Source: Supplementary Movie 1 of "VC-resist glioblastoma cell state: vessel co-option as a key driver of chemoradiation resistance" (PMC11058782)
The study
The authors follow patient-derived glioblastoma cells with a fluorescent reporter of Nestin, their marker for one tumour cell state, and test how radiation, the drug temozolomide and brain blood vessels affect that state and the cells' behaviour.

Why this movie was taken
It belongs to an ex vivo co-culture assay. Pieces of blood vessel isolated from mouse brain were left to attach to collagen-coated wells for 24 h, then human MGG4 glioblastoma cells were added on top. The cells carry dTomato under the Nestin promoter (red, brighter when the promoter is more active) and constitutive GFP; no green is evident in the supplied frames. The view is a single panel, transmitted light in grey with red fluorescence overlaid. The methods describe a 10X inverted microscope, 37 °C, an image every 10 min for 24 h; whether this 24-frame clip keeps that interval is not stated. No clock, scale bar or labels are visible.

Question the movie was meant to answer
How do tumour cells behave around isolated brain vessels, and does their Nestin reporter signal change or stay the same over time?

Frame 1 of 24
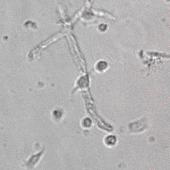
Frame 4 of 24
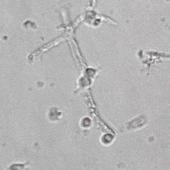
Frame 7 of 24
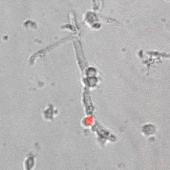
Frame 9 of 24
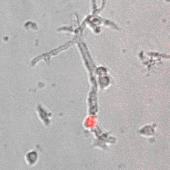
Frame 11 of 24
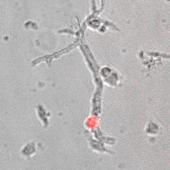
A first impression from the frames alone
Reporter rise may be too quick for promoter activation starting at vessel contact. Seen: signal is undetectable in frames 1-3, faint in 4, strong by 7 and near the display ceiling by about 8. Established knowledge: transcription, translation and dTomato chromophore maturation, which takes roughly an hour, delay visible signal after promoter activation. Inference: if the interval is 10 min, the rise spans under an hour and visible contact comes only at about frame 6, so the programme probably began before contact and perhaps before the movie. Skipped frames, a focus change, maturation of stored protein or a narrow display range could also explain the speed. The timing therefore bears directly on whether vessel touch can be the trigger.

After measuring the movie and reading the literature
Vessel-side tumour cell reddens before clear vessel overlap
In the one tumour cell that reddens beside an isolated vessel, red appears about 40 minutes before cell and vessel clearly overlap, but the cell was already within about a micrometre of the vessel when filming began, so the movie cannot tell whether touch, nearness or chance started the switch.

What fails first: the idea that the cell meets the vessel only at frame 6 does not hold. Measured in all directions toward the vessel, the cell's edge lies 1.5 pixels from dark vessel structure in frames 1-3, about a micrometre and near the resolution limit. The vessel then recedes slightly in frames 4-5 and returns across the cell in frames 6-7. What happens late is clear overlap, not first nearness, and touch before or during frames 1-3 cannot be ruled out.

The reporter rise itself is real, in one of one reddening cell. Red is absent in frames 1-3, faint but well above that frame's background in frame 4, and strong by frames 7-8. Focus does not jump. The display has a hard floor and a clipped ceiling, so only the shape between them can be used.

The suspicion that this is too fast rested on a 10-minute interval. Fig. 5E stamps the same series every 20 minutes: first red at 60, clear overlap near 100, bright by 120-140 minutes. The second movie's single cell shows a rise of very roughly two hours, although a vessel-free cell in Supp. Fig. 2G brightens more slowly.

Red precedes clear overlap by two frames, and tandem dTomato takes 60-93 minutes to half-mature. The promoter was therefore probably active well before overlap. Simple fits agree, but the unknown display floor leaves onset anywhere from about +20 to -400 minutes, and without a floor the fastest maturation fits slightly better. So overlap at frame 6 did not start the switch in this cell; what did is untested.

Evidence points several ways. In Movie 2 the cell lies beside the vessel for 15-20 frames before reddening, the order expected of a vessel cue. Vessel-conditioned medium raises the Nestin-high fraction. Yet the two other vessel-attached sites in this clip never redden, and control cells without vessels also switch. Earlier touch, soluble factors and chance all remain open. Movie 1 shows no GFP, so proportional normalisation cannot be done.

The paper prints the frames and claims only 'close proximity'. I found no discussion of reporter lag in the passages read, and Figs 5-7 and Supp. Figs 2 and 11-13 do not order onset against contact. What is left is a modest caution from one cell: the first visible red is later than the switch, so the moment of overlap in this clip should not be read as its cause.

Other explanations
1. Trigger is the clear overlap at frame 6: excluded as cause of the first red in this 1 cell, since red precedes it by two frames; about 0.03. 
2. Trigger is earlier touch, nearness or soluble vessel factors, before or early in the clip: fits the 1.5 px gap in frames 1-3, Fig. 7A conditioned-medium induction and Movie 2's order; about 0.55. Touch and soluble cue cannot be separated here. 
3. Switching unrelated to the vessel: naive NesLO-sorted cells (Fig. 1M), control medium (Fig. 7A) and the no-vessel arm of Fig. 5H also contain NesHI cells, and Supp. Fig. 2G shows a vessel-free cell in agar turning on; about 0.35. 
4. Focus or volume: no sharpness change. In Movie 2 GFP rises 100 to 153 while red rises about 11 to 245, but that GFP rise is a real 1.5-fold change which may include focus or bleed-through. Movie 1 has no visible GFP, so the normalising test cannot be run; about 0.07. 
5. Display window exaggerating abruptness: contributes, cannot create a cell-localised rise. 
6. Another red object: early red at (88,120) lies on the cell centred at (86,121), but offset about 2 px toward the vessel, and later red extends to x about 94; about 0.07.

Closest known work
Nearest: PMC11058782 (source, opened): same cell and same stamped series; already claims only proximity and shows conditioned medium suffices. PMC8938947 (opened at passages): tdTomato t50 93 min in budding yeast, 1 h in vitro at 37 C; states that maturation limits readout of dynamic processes; differs in organism and question. What is left as new: only the ordering in one cell (first red two frames before clear overlap) and the caution it implies. PMC5626736, PMC5190064, PMC4924994: titles and abstract openings only, not opened (microRNA reporter kinetics; endothelial response to GBM contact; ephrin-B2 in perivascular GBM invasion); none seen to report this ordering.

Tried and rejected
Rejected: the 10-min interval (Fig. 5E stamps are 20 min). Withdrawn after the radial gap measurement: my own statements that the cell starts 4-6 um away and that visible touch is unlikely to be the trigger (a check against). The radial edge finder misfires in some directions (edges at 9-17 px), so small gaps are approximate; frames 6-8 lack a clean edge toward the vessel, consistent with overlap. Rejected: frame 4 as colour noise (7.84 against in-frame maximum 1.50), although a null pooled over all frames reaches 8.16 because some frames carry a diffuse red wash. Rejected: focus jump. Counter-cases: the two other vessel-attached sites (middle, top) stay at or below 11, matching that wash, through 24 frames, so attachment alone did not redden them; this weakens a simple touch-trigger and equally a simple proximity-trigger. The lower-right box in that call is contaminated by the red cell and was not used. Cannot be run: raw intensities, GFP normalisation in Movie 1, time before the clip, MS2 transcription imaging. Movie 2's interval is unresolved: by eye about 6-9 frames per hour against Fig. 5I, while Methods give 20 min per stack.

